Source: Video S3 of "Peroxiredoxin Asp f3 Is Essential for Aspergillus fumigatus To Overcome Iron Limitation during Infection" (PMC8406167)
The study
The authors study the peroxiredoxin Asp f3 and its relative Af3l1 by removing or switching off their genes, and test growth and survival of the fungus, including when iron is scarce.

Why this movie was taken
It is one of a set following mitochondria in single hyphae after different incubation times; this one is at 72 h, and the caption says the same hypha was also filmed at 24 h (Video S2). The strain lacks af3l1, and its aspf3 gene needs doxycycline to be switched on; none was given, so aspf3 is repressed. Conidia were grown in RPMI 1640 with 100 ng/ml FeSO4 and 200 µg/ml lactoferrin, which binds iron, at 37°C with 5% CO2. Green is GFP targeted to mitochondria; the grey outline appears to be bright field. Single panel, laser scanning confocal, optical stacks covering the whole hypha, 6 frames. Frame interval not stated, no clock. Scale bar 7.5 µm.

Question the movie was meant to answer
What do the mitochondria look like in this hypha after 72 h, and does their shape or position change between frames?

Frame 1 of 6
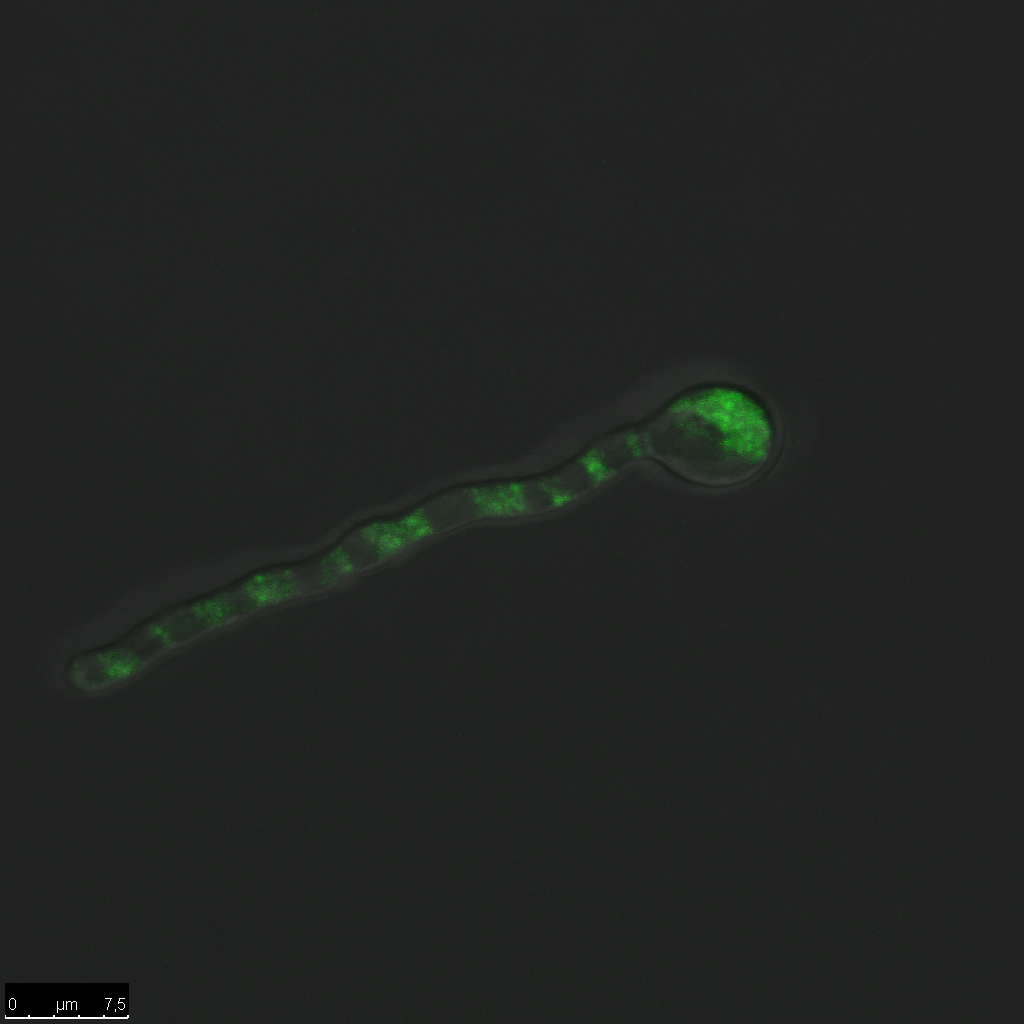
This is a single *Aspergillus fumigatus* germling: a conidium that swelled to about 7 µm and sent out one unbranched germ tube, roughly 38 µm long. In growing *A. fumigatus* hyphae, mitochondria form a tubular, highly dynamic network (PMC5960683), remodelled by fusion and fission, and they need iron for heme and iron-sulfur clusters. Here lactoferrin restricts iron, and the cell lacks Af3l1 with *aspf3* repressed, so two related peroxiredoxins, a family that detoxifies peroxides, are missing or depleted. The movie asks whether mitochondria stay organised and mobile under this combination.

Growth has stopped, not just slowed: in the companion movie at 24 h the same germ tube already had this length and the same bends. The mitochondrial GFP now lies in granular clumps along the tube and in a dense mass along the far side of the conidium, not in continuous tubules. The stretches between clumps carry only a faint haze and are probably vacuoles displacing the cytoplasm, though no vacuole marker confirms this. GFP still concentrated in patches argues against wholesale release into the cytosol, but stable GFP can outlast mitochondrial function, so the form alone does not show whether these organelles still work.

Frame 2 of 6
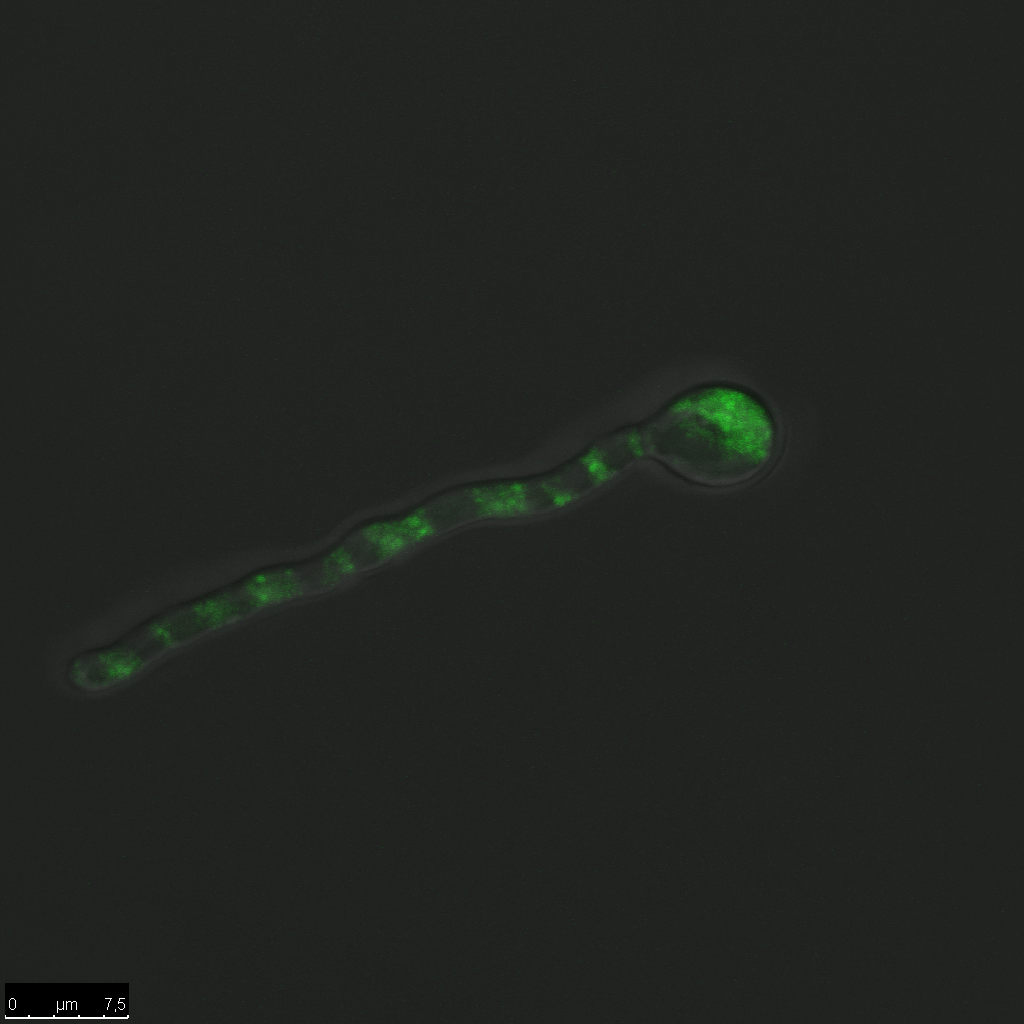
The mitochondria stayed in place over this interval. Every clump along the germ tube can be matched to its counterpart in the previous frame, with the same spacing and nearly the same outline, and the mass in the conidium still sits against the far wall. No clump visibly splits, merges or sends material across the gaps, and the tip has not advanced. The displacement of about 0.1 µm is shared by tip, conidium and clumps, so it is drift rather than transport, and the finer grain changes inside clumps are too small to count as remodelling.

This fits organelles that are no longer being carried or reshaped, perhaps because the cell lacks energy or has died, or because probable vacuoles hem them in. A very short frame interval could give the same picture, but in the companion movie of this hypha at 24 h, bright mitochondrial spots visibly shift between neighbouring frames. If both movies were taken at a similar rate, which is not stated, the stillness is a real change in the cell. The stable gaps show that whatever occupies them is also not shifting, but do not identify it as vacuole.

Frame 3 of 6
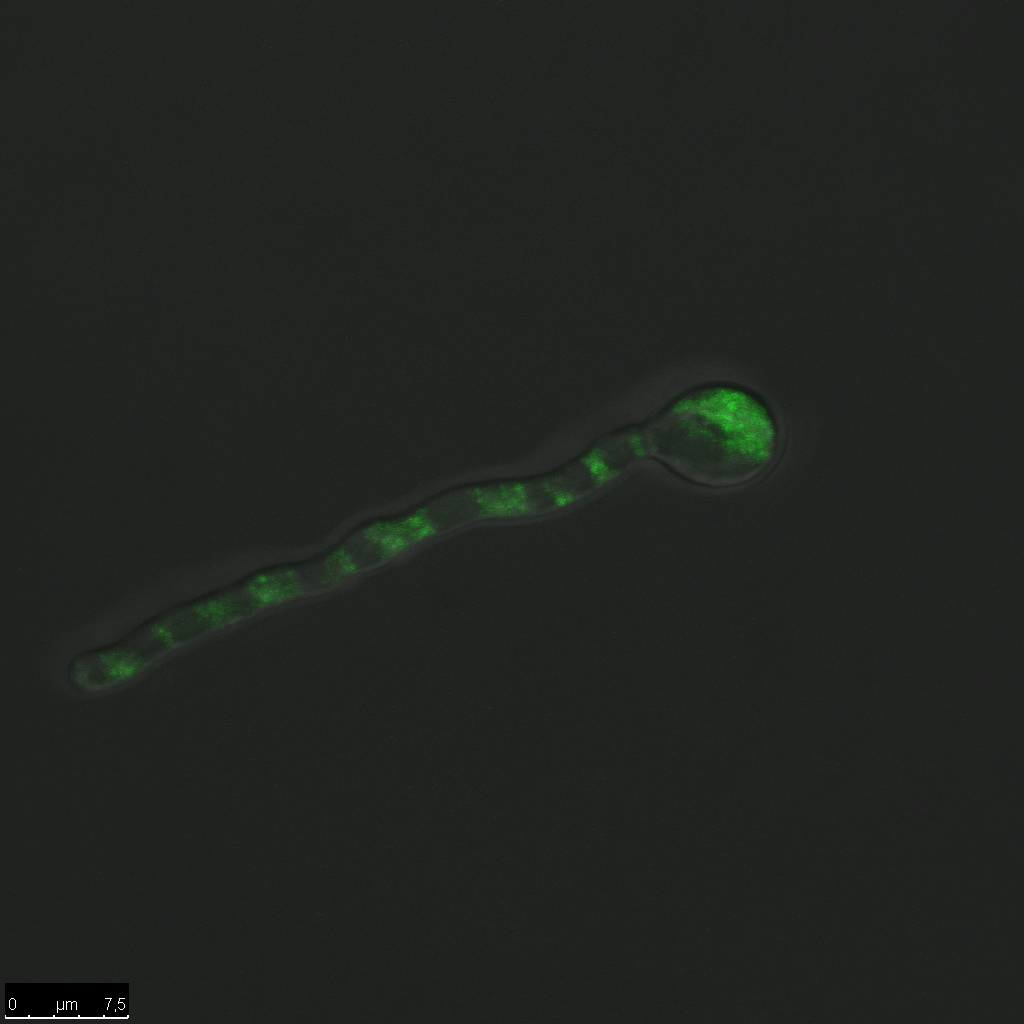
The mitochondria remain stationary through a second interval, so the stillness was not a single quiet moment. Each clump in the germ tube keeps its neighbours and the gaps between them, the conidial mass still ends at the same ragged border with the unlabelled region, and the tip has not extended. Slight differences in grain and edge sharpness within the clumps are no larger than scan noise or a small focus shift would give, so they do not show fission or fusion.

Neither directed transport nor noticeable passive jostling is visible, which suggests the organelles are held in place, perhaps by crowding in the remaining cytoplasm or by cytoplasm that has stiffened as energy ran out. That is a guess, and frames taken close together could still hide slow movement. The gaps have not filled with GFP, so there is no sign of the reporter leaking from the clumps during this interval.

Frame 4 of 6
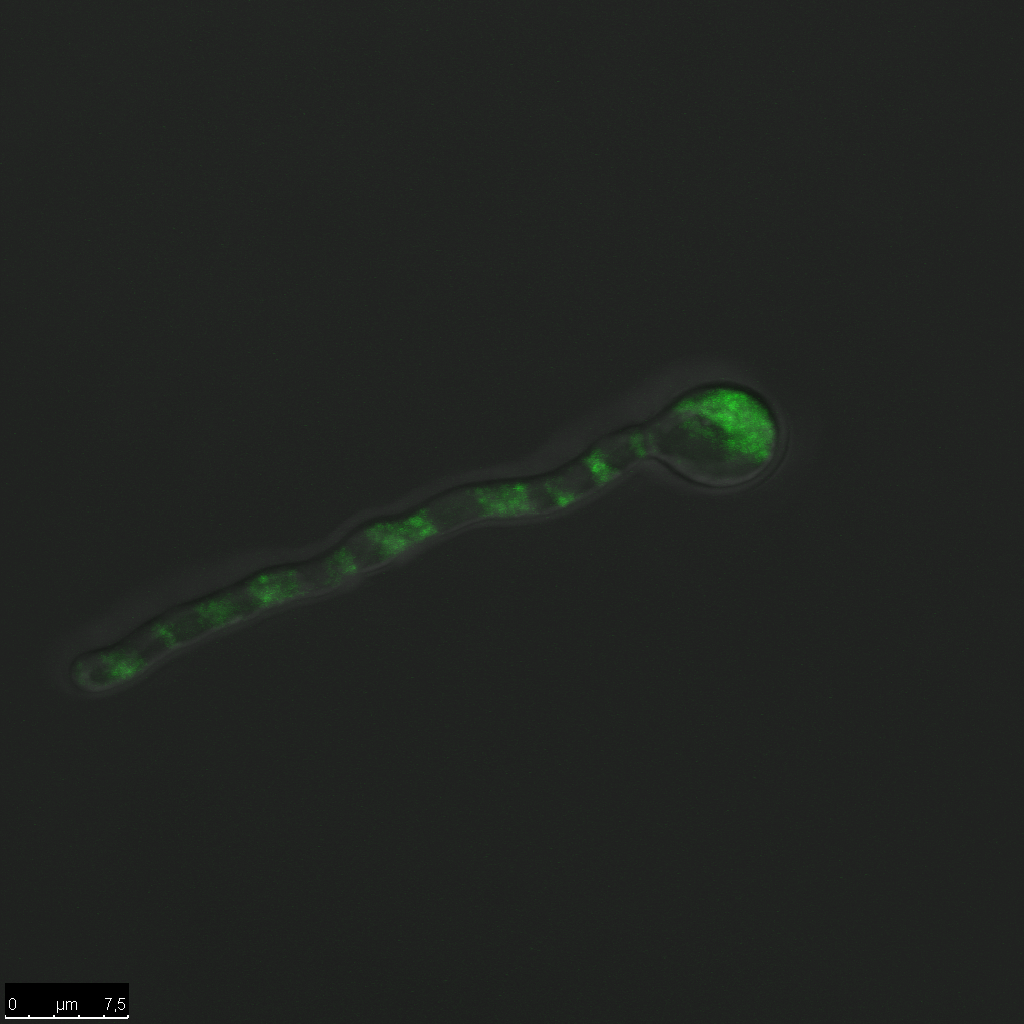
The mitochondria again keep their places, so three successive intervals now show no transport, fission or fusion that can be told from noise. Every clump from the conidium neck to the tip has the same neighbours, shape and extent, and the conidial mass keeps its ragged inner border. Once the shared drift is removed, no clump has moved more than about 0.02 µm, so even the small wandering expected of loosely held organelles is not seen.

The mitochondrial GFP is about as strong as before and the gaps keep the same faint haze, so the reporter is neither visibly spreading nor being lost. The germ tube also keeps its width and outline, with no sign of bursting or collapse. The cell therefore looks structurally intact but inactive, which fits either deep arrest, probably from failing energy supply, or death with its contents preserved. GFP position alone cannot separate these, and the unknown frame interval still limits how much the stillness means.

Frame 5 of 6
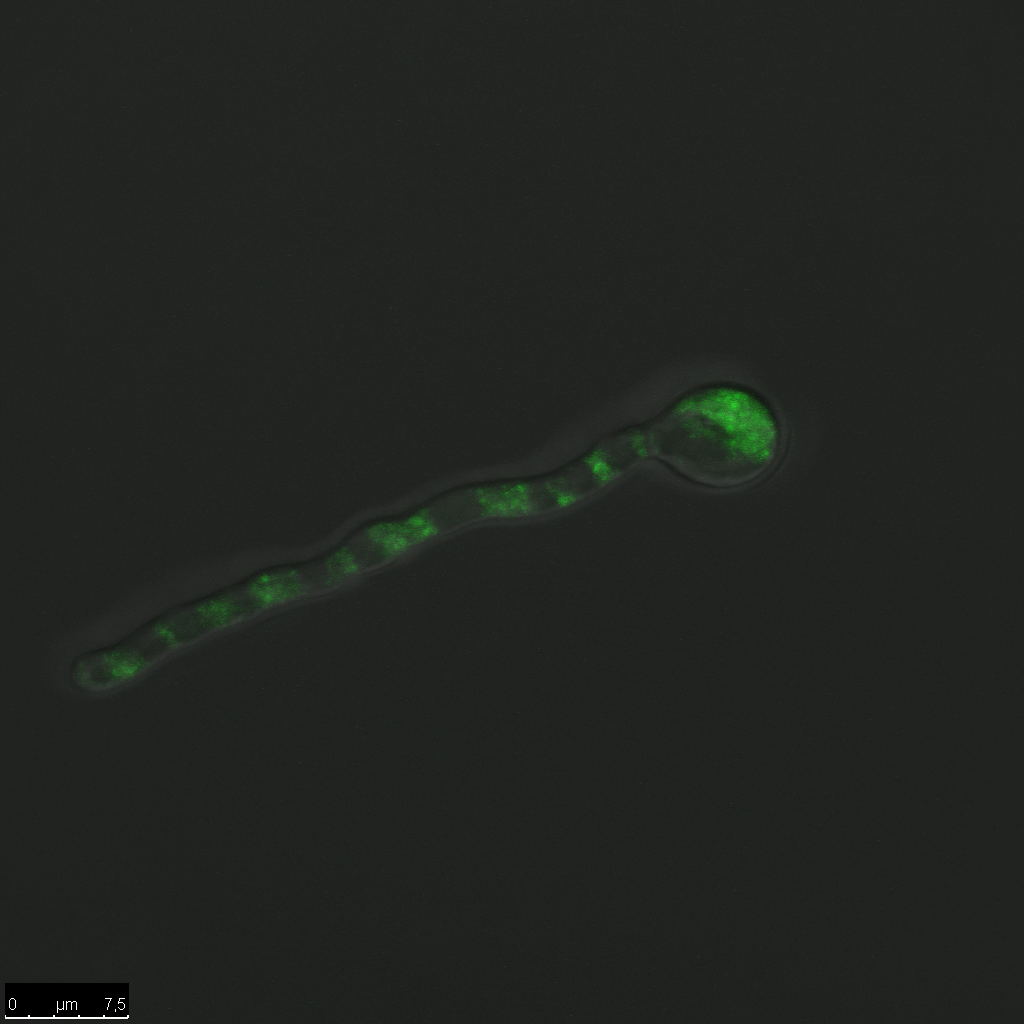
The mitochondria stay put through a fourth interval, with no transport, fission or fusion that can be told from noise. Each clump keeps its outline, brightness, neighbours and gaps, the conidial mass keeps its ragged inner border, and the tip has not advanced.

Transport and remodelling would be expected to fail together if their common supply of energy had run out or the cell had died, whereas loss of one motor should leave fission and fusion running. No clump as a whole divides or joins another, which leans toward a shared cause, but splitting inside a dense clump could go unresolved, so the evidence against transport is stronger than that against fission. The cause remains a guess, because nothing here reports ATP or viability and the unknown frame interval could still hide slow remodelling.

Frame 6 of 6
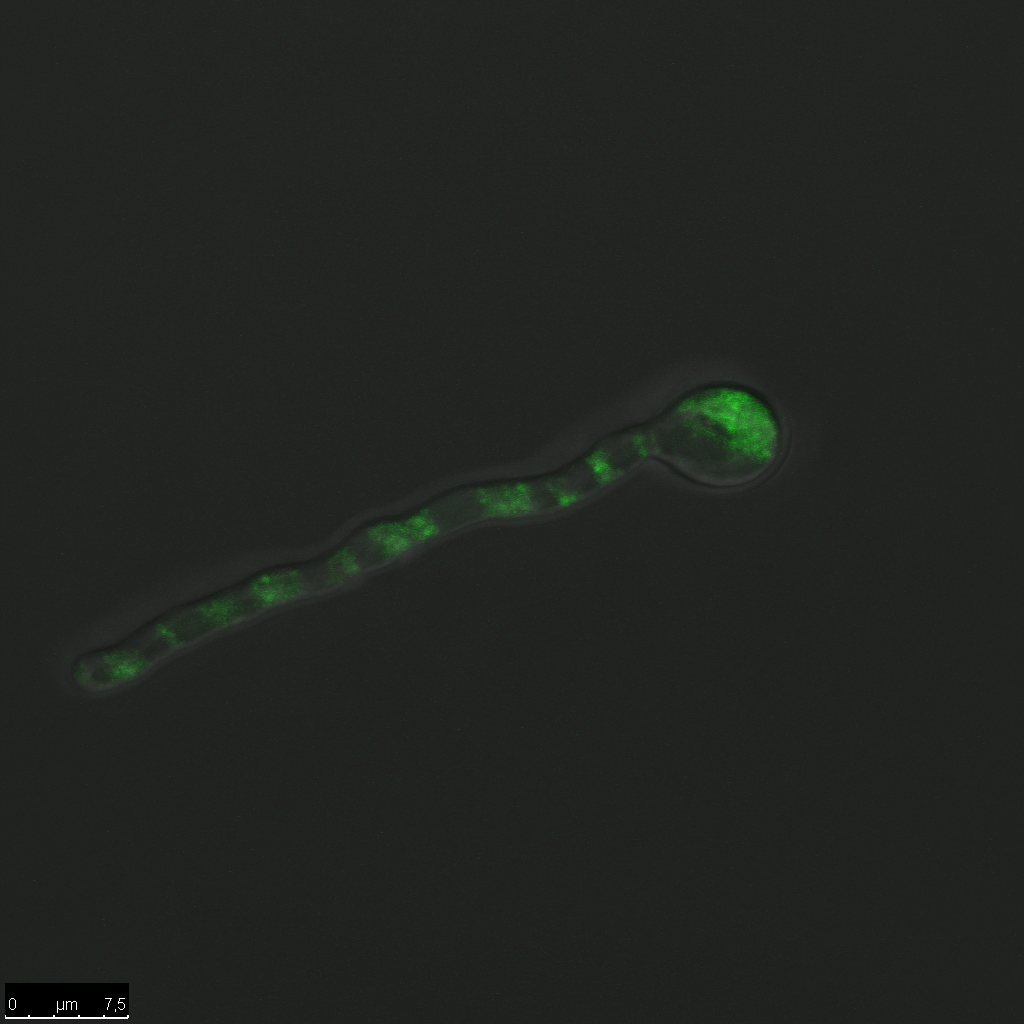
The mitochondria end the movie where they began, with no transport or rearrangement resolved in any of the five intervals. The conidial mass keeps its ragged inner border, the germ-tube clumps keep their order and spacing, and the tip has not advanced. The first and last frames match as closely as neighbouring frames do, so slow change is not building up, and the few percent loss of GFP signal is probably bleaching.

The answer for this hypha at 72 h is therefore clumped, stationary mitochondria in an intact-looking cell. At 24 h the companion movie shows the same hypha with mobile mitochondrial spots and some GFP at the very apex, so the organelles were rearranged and then lost their mobility between the two recordings. In *A. fumigatus* hyphae given lethal hydrogen peroxide, mitochondria likewise fragment irreversibly, often cluster and stop moving, and this correlates with death (PMC5960683). Prolonged peroxiredoxin loss and iron restriction may have led here through peroxide damage or failing respiration, but the movie measures neither ATP nor peroxide. Separating death from deep arrest would need a viability or membrane-potential dye, or regrowth after doxycycline or iron is added.

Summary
In growing *A. fumigatus* hyphae, mitochondria form a dynamic tubular network that fusion and fission reshape (PMC5960683). Their respiration needs iron for heme and iron-sulfur clusters, and peroxiredoxins help remove damaging peroxides; Asp f3 reduces hydrogen peroxide and co-localises with peroxisomes (PMC5022050). This germling lacks Af3l1, has *aspf3* repressed and grew with lactoferrin withholding iron. At 72 h it is one swollen conidium with an unbranched germ tube of about 38 µm. The companion movie shows the same length at 24 h, so net growth had stopped by then.

From frame 1, the mitochondrial GFP lies in granular clumps along the tube and in a dense mass along the far side of the conidium. Through frame 6, the clumps keep their order, shape and spacing, the gaps keep the same faint haze, and the tip does not advance. The whole cell drifts together by about 0.4 µm; with that removed, no clump moves more than about 0.02 µm. The outline stays intact. Energy failure, dense crowding or death could explain the stillness. The elapsed time within the 72 h recording is unknown.

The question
At 72 h the mitochondria appear as clumps without resolvable continuous tubules, and neither clump shape nor position changes beyond shared drift and noise. Frame 1 shows the form; frames 1 and 6 compared show the lack of movement, since after alignment they match as closely as neighbouring frames (correlation 0.996). The same comparison in the 24 h movie of this hypha gives 0.74, with bright spots visibly shifting, so the method does detect movement and the mitochondria were mobile earlier. Neither interval is stated, so this contrast assumes similar frame rates, and splitting or fusion inside dense clumps could be missed. One hypha, with no strain or iron control, cannot tie the stillness to peroxiredoxin loss, iron scarcity or their combination, nor show whether the cell is alive. The picture does resemble *A. fumigatus* hyphae given lethal hydrogen peroxide, whose mitochondria fragment, often cluster and stop moving (PMC5960683).

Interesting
1. Gaps alternate with clumps along the tube and fill much of the conidium nearest the neck. Vacuoles may have enlarged, as in old basal cells of *A. oryzae*, where they occupy nearly the whole cell (PMC3004950), and squeezed mitochondria between them. I am moderately confident; a vacuolar dye such as CMAC would test it.

2. The conidium's mitochondria are crowded to its far side, whereas at 24 h they filled most of it around a small dark area, and GFP also lay at the tube apex. An expanding vacuole may have pushed the organelles aside before they stopped moving. My confidence is low. Imaging this hypha between 24 and 72 h, with and without doxycycline or added iron, would test this.

3. The reporter stays concentrated in clumps while the wall outline remains intact, but the gaps carry a faint haze that differs from gap to gap and stays constant. Mitochondrial membranes may survive after function stops, with a little GFP released or taken into vacuoles, or the haze may be autofluorescence or out-of-focus light. My confidence is low. A membrane-potential dye, a viability stain and regrowth after restoring iron or *aspf3* expression would distinguish arrest from death; an unlabelled strain would test the haze.

